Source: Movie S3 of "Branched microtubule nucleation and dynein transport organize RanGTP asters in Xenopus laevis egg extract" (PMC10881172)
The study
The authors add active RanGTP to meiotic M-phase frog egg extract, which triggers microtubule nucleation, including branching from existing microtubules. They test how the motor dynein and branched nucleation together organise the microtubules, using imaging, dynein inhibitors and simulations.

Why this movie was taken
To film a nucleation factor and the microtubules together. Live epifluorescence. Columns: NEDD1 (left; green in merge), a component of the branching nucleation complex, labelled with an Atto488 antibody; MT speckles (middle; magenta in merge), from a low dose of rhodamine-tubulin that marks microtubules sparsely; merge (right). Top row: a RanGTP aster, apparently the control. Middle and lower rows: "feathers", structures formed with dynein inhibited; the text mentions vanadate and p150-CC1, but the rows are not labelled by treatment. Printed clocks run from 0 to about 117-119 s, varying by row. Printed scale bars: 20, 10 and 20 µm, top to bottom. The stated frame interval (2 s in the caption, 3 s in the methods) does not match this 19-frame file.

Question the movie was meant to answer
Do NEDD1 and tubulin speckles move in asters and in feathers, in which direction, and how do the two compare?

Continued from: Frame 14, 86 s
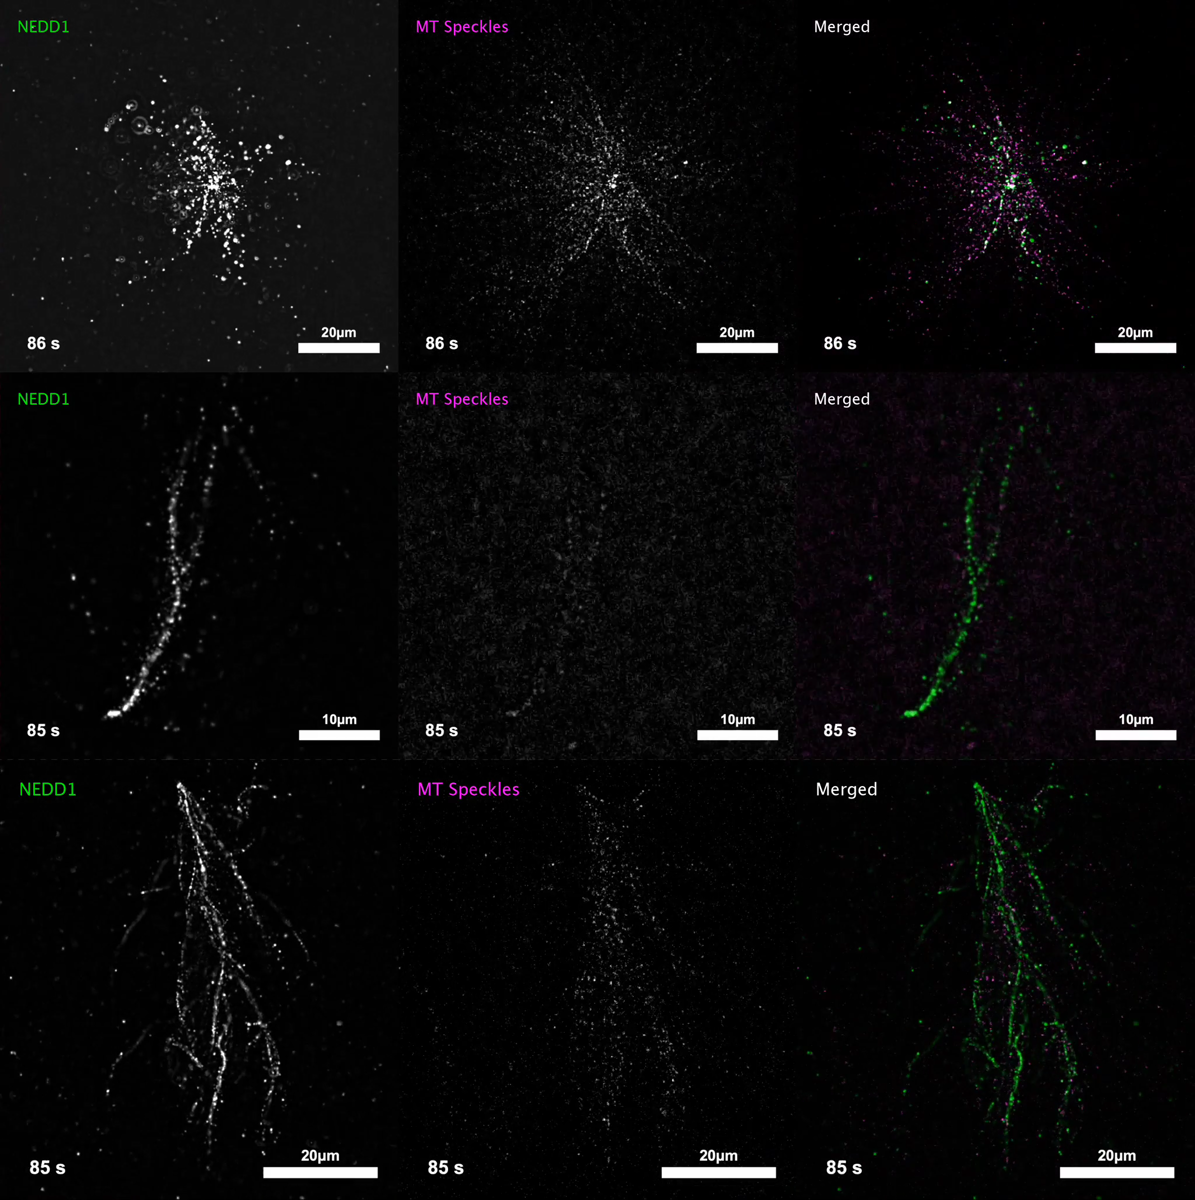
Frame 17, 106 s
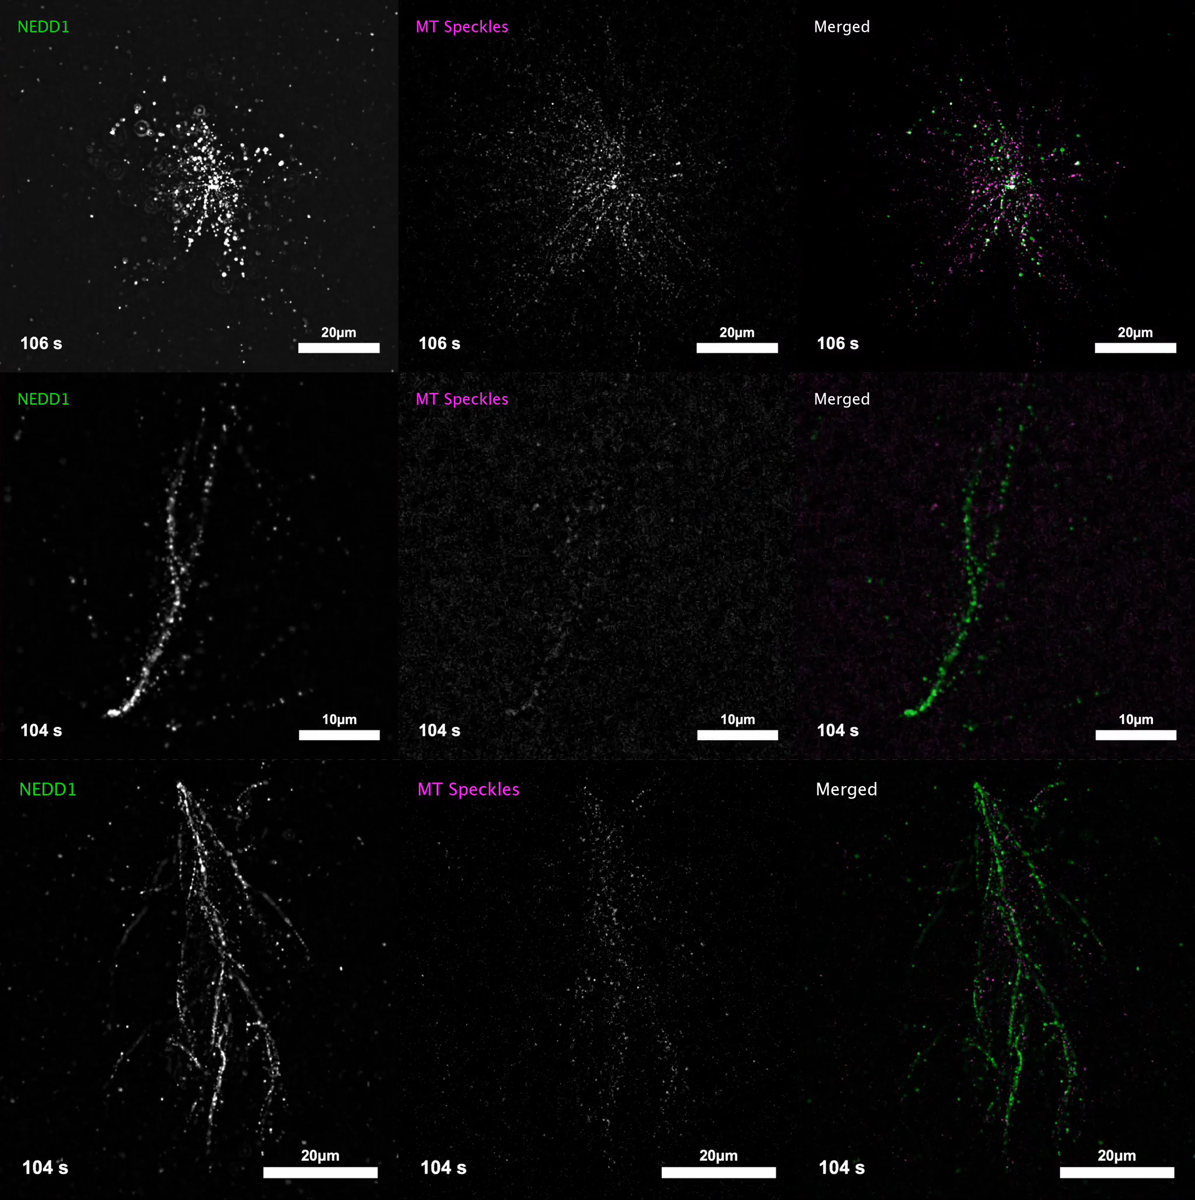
The aster's contraction continues at its steady pace, but one cluster now outruns it. The side-arm cluster carrying both NEDD1 and tubulin moves about 1.7 µm toward the focus, near 5 µm/min, up from about 3. NEDD1 puncta and speckles across the outer arms still move in by only 0.5 to 0.8 µm, no faster than before. The aster's flow is therefore not speeding up. The cluster is more likely travelling along its arm, perhaps as dynein cargo or on a fast-sliding microtubule, than reporting the lattice around it. The focus stays compact; the outer tubulin arms look dimmer, but bleaching or focus could cause that.

In the feathers, NEDD1 puncta hold position, mostly within about 0.3 µm, and the tubulin speckles also show no net shift, so neither marker is transported along the bundles with dynein inhibited. Beside the middle feather's narrow end, a row of NEDD1 puncta becomes visible over roughly 18 µm, curving away from the main bundle. It may be a branch gathering NEDD1 or an existing microtubule settling into focus; tubulin there is too faint to tell. The NEDD1 spot flanking the same feather barely moves over 20 s, so it remains bound.

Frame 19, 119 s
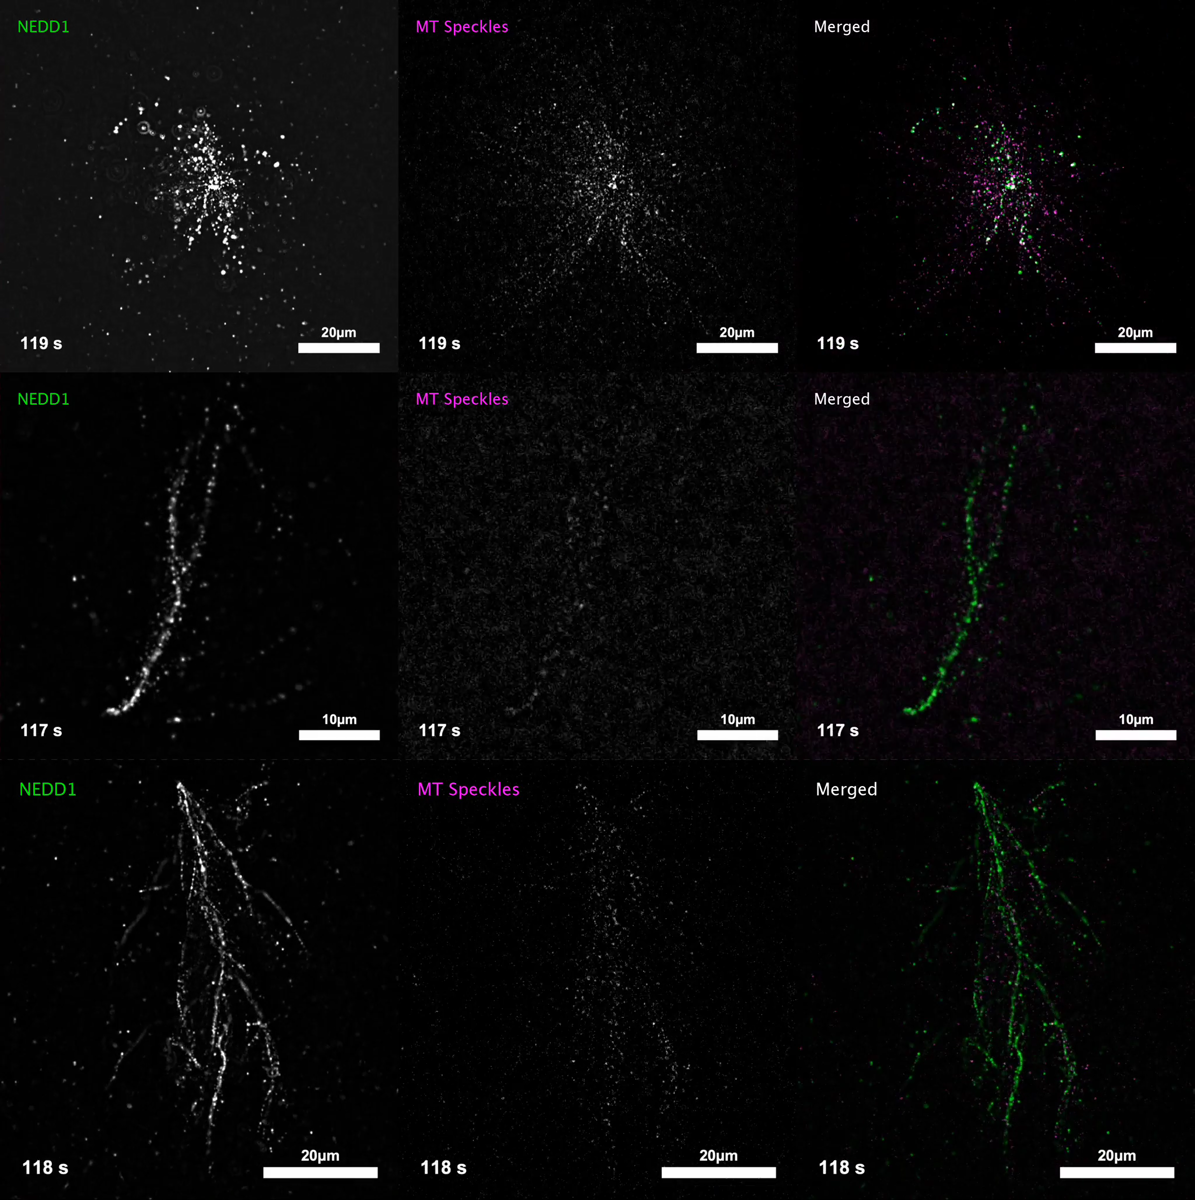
Dynein probably keeps drawing the aster inward, and the motion reaches the whole network. NEDD1 puncta and tubulin speckles shift inward together over 13 s, from about 0.15 µm near the focus to about 0.5 µm on the outer arms; puncta on the lower arms move by roughly a third of a micrometre. Shared motion in both markers suggests that NEDD1 rides with the sliding lattice. The side-arm cluster's tubulin fades while its NEDD1 stays bright, and it ends about 1.2 µm closer to the focus, still near 5.5 µm/min and more than twice as fast as its surroundings. Faint tubulin arms still reach toward 30 µm, but NEDD1 now lies somewhat closer to the centre than at the start, so growth and branching have only partly replaced what moved in.

In both feathers, NEDD1 puncta and tubulin speckles keep their places, and no pole forms. The middle feather's narrow end loses about a quarter of its NEDD1 signal, which argues against steady accumulation there, while the row of puncta beside it grows brighter. Over two minutes, NEDD1 and lattice move slowly toward the aster centre but show no net transport along feathers, consistent with dynein driving the flow.

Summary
In this extract, RanGTP drives branched nucleation. From other work, NEDD1 brings γ-tubulin to existing microtubules, new branches arise mainly near minus ends [PMC6519983], and dynein gathers those ends. All structures were assembled at 0 s. The aster contracted throughout: NEDD1 puncta and tubulin speckles moved inward together, at about 0.7 µm/min within 10 µm of the focus, 1.2 to 1.4 µm/min at 10 to 20 µm, and about 2 µm/min at 20 to 30 µm. That is a nearly uniform shrinkage of 9 to 10% per minute, steady over two minutes. Growth and branching probably replaced part of what moved in, since tubulin arms still reached toward 30 µm while the mean radius of NEDD1 signal fell from about 15 to 13 µm. Uneven focus or fading could contribute to that fall.

With dynein inhibited, microtubules formed feathers with one dense end and splayed branches. Neither gathered into a pole, and both NEDD1 and speckles showed almost no net movement, about 0.1 µm/min or less along the main bundles. Branching probably builds polarised arrays without dynein, which then gathers them. Speckle signal fell by roughly 30 to 60%, so bleaching or turnover limits late readings.

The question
The movie answers this for bulk motion. In the aster, NEDD1 and tubulin speckles both move toward the centre, seen in every interval and in all directions around the focus, with tubulin perhaps slightly slower at the rim. Similar speeds suggest that NEDD1 is bound to a sliding lattice. In feathers, both markers stay in place (compare 0, 46, 85 and 117–118 s). Frames are 6 to 7 s apart, so brief fast runs by a few NEDD1 particles would be missed; a faster-sampled companion film marks some on a feather, although most of its NEDD1 is stationary. The contrast fits dynein-driven transport. In related extract networks of stabilised microtubules, p150-CC1 strongly slowed contraction whereas blocking kinesin-5 had little effect [PMC4764591]. Unlabelled treatments and one example aster cannot prove cause here or separate vanadate from p150-CC1.

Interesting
Speed in the aster rises with distance from the focus, as in a network that contracts throughout its volume, rather than one in which every microtubule slides in at the same speed. Dynein clustering minus ends throughout the arms would give this. Confidence is high for the gradient and moderate for the cause. Speckle tracking during graded dynein inhibition would test it.

One side-arm cluster breaks that rule. It went from about 24 to 17 µm from the focus, at 3 µm/min to 86 s and then about 5 µm/min, although the network around it moved no faster than about 2.5 µm/min. It is probably carried along the arm, perhaps as dynein cargo. Confidence is high for the speed and low for the cause. Labelled dynein and faster frames would separate these.

In the lower feather, nearly 90% of NEDD1 signal lies within half a micrometre of its bright lines, but only about half of the tubulin signal does; the rest lies between the lines in an equally wide envelope. Many microtubules may carry little NEDD1, especially toward their plus ends. Confidence is moderate, because background and sparse labelling contribute. Dense tubulin labelling with EB1 would test it.

Some NEDD1 rows emerge during the movie. An outer branch of the lower feather sharpens from a blur by 26 s, and a row beside the middle feather's narrow end appears at about 91 to 104 s. The first is mainly a focus change; the second could be focus or new NEDD1 binding. Confidence is low. Three-dimensional imaging with EB1 would tell.

